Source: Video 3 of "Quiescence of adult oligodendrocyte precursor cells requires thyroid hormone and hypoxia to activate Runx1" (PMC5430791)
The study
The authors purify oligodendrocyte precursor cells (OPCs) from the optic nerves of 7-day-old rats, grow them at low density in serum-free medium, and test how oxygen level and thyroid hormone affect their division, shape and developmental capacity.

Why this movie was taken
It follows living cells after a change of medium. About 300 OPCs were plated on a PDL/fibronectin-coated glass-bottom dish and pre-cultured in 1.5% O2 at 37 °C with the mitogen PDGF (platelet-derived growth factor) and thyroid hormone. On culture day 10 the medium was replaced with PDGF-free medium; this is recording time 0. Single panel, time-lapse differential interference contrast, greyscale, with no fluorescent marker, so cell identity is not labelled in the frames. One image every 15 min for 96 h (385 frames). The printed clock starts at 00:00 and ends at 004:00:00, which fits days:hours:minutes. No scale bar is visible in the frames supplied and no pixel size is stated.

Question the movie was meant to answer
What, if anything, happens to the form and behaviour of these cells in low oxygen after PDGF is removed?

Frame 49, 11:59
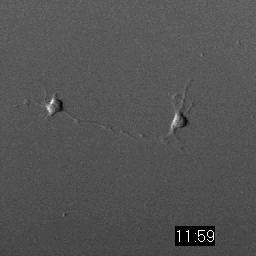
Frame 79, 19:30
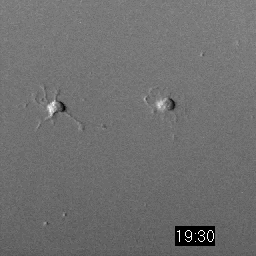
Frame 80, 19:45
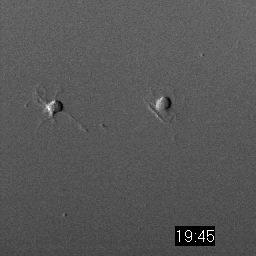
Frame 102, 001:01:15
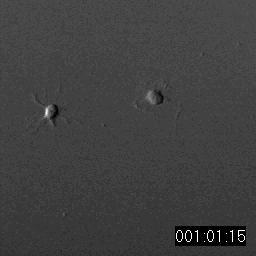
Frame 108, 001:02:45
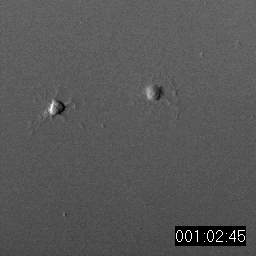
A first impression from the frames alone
Persistent directional migration for about two days without a lasting leading process. Seen: from about 10:45 to 002:12:15 the body advances along a fairly consistent diagonal, with small reversals, while its process pattern changes in almost every sampled frame. Fixed specks hold their place, so this is not stage drift. A faint strand lags behind the body during the second day, as expected for a rear tether. Earlier notes treated each short step as lacking direction; the whole track looks more persistent than that. Known: precursors usually migrate along a leading process. Inference: direction is stored elsewhere, for example in rear adhesion, internal polarity, or a gradient of matrix or neighbour-derived signal. It also means loss of bipolar shape did not stop motility within the first two days after PDGF removal.

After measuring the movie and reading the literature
One round glial cell crept steadily one way
After its growth factor was removed, one of the two cells filmed became round and many-armed but still crept slowly in nearly one direction for about 50 hours without a lasting front arm, while the other cell stayed put; why it kept its direction was not tested.

What could not be tested comes first: flow in the dish, gradients, cell fate and the cause of the direction. The behaviour is seen in 1 of 2 cells.

In the first nine hours after PDGF removal the left cell moves along a bipolar axis and stops. The right cell stays until about 9:44, puts up a leading process and follows it. It then rounds up, grows short processes all round and creeps up and left until about 60-65 h.

The first reader's track is real. From frame 44 to 242 the body moves a net 98.7 px, while specks are fixed and the left cell moves 3.4 px. On 4-h averages all eleven steps point between 96 and 169 degrees, straightness is 0.92, and 0 of 20,000 random-direction walks went as far. A second tracker gives 0.93, and the marks sit on the soma. Velocity correlation is flat out to 24 h and vanishes when the mean is removed: a steady bias plus noise. One track cannot separate this from persistence lasting tens of hours, which gives the same straightness in 17% of runs at 20 h.

No leading process lasts after the first leg, but transient processes and arc-like membrane appear on the advancing side. Process imbalance foretells movement weakly with one tracker (0.19-0.28) and hardly with the other (0.05-0.15), so protrusion steering is only a hint. The front-rear comparison was uninformative. The claim that direction is stored elsewhere is therefore neither shown nor refuted.

The rear strand is a left-behind process that retracts. It has nearly gone by frame 134, yet the heading lasts another 27 h, which argues against that tether as the store, though fainter filaments follow. The cell neither homes on its neighbour nor moves straight away from it. Passive drift of a loosely attached cell remains possible, although the fixed neighbour and the stop count against it.

It does not repeat: 0 of 3 multi-process cells tracked in Videos 2 and 4 are straight (0.30, 0.09, 0.29; best 49.5-h window 0.63). Their media differ, so they are weak controls.

The source paper uses Video 3 only for change of form and reports slow movement of multi-process cells from Video 2; its figures on PDGF removal are fixed cells. Rat OPCs without a cue move randomly, and OPC migration is described as cycles with a leading process. Net movement without a fixed leading process is known in multipolar retinal cells. What is left is a single clear example. That motility lasted about two days past loss of bipolar shape is shown for this one cell only.

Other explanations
1. Passive displacement of a weakly attached round cell by medium flow or tilt (about 0.2). For: constant bias with uncorrelated residuals. Against: the neighbour, also round, stays fixed; the first leg used a leading process; motion stops by about 65 h. Not testable here: no flow marker.
2. External cue such as a matrix, neighbour-derived or electric gradient (about 0.15). For: flat velocity correlation. Against: heading differs from bearing to the left cell by about 54-119 degrees in all five windows, so no homing and no simple repulsion; the gap does shrink from about 122 to 75 px.
3. Chance: ordinary persistent walk in a cell picked because it moved (about 0.1). n = 1; persistence of 20 h gives this straightness in 17% of runs.
4. Direction stored in rear adhesion (about 0.05). Against: the main strand is nearly gone by frame 134, yet straightness is kept for about 27 h with no clear speed jump (2.26, 1.86, 1.91 px/h). For: faint later rear filaments (frames 154-172).
5. Stage drift or tracking error: excluded by specks, the left cell, two trackers and overlay.

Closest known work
Nearest: PMC9208757 (passages opened): multipolar horizontal cells in zebrafish retina migrate with protrusions in many directions, overall directionality and rearward F-actin. Same: net direction without a fixed leading process. Differs: tissue, cell type, crowding.
PMC5430791 (source, opened): same movie; says multi-process adult-like OPCs move slowly; does not describe straight movement after PDGF removal.
PMC5133942 (passages opened): rat OPCs without a field move in random directions and become directed in an electric field. Differs: no applied field here.
PMC3850904 (passages opened): OPCs move by cycles of leading-process extension, soma translocation and trailing-process retraction, control mean 12 um/h. Same: first step and rear retraction. Differs: no lasting leading process later.
PMC4404621 (abstract only): directed OPC migration in electric fields needs ARP2/3.
Left as new: one example of about 50 h of straight creeping by a multi-process cell after PDGF withdrawal. Ten title-and-abstract searches of open papers found no such report; the classic O-2A migration papers were not reached.

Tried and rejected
Front-versus-rear process occupancy: rejected as evidence, because the stationary left cell shows a similar bias along the same axes, partly DIC shear. Protrusion steering: kept only as a hint, because it weakened to 0.05-0.15 with a second tracker. Raw 15-min straightness: dominated by jitter. Homing to the left cell: heading and bearing disagree. Video 4 bottom cell (net 55 px in 32 h, straightness 0.67): not counted for or against, because it ends at a clump where the tracker may have jumped. Video 1 (0.71): not counted, tracker off the cell at frame 33 and cells divide. No micrometre values, as no pixel size is stated.

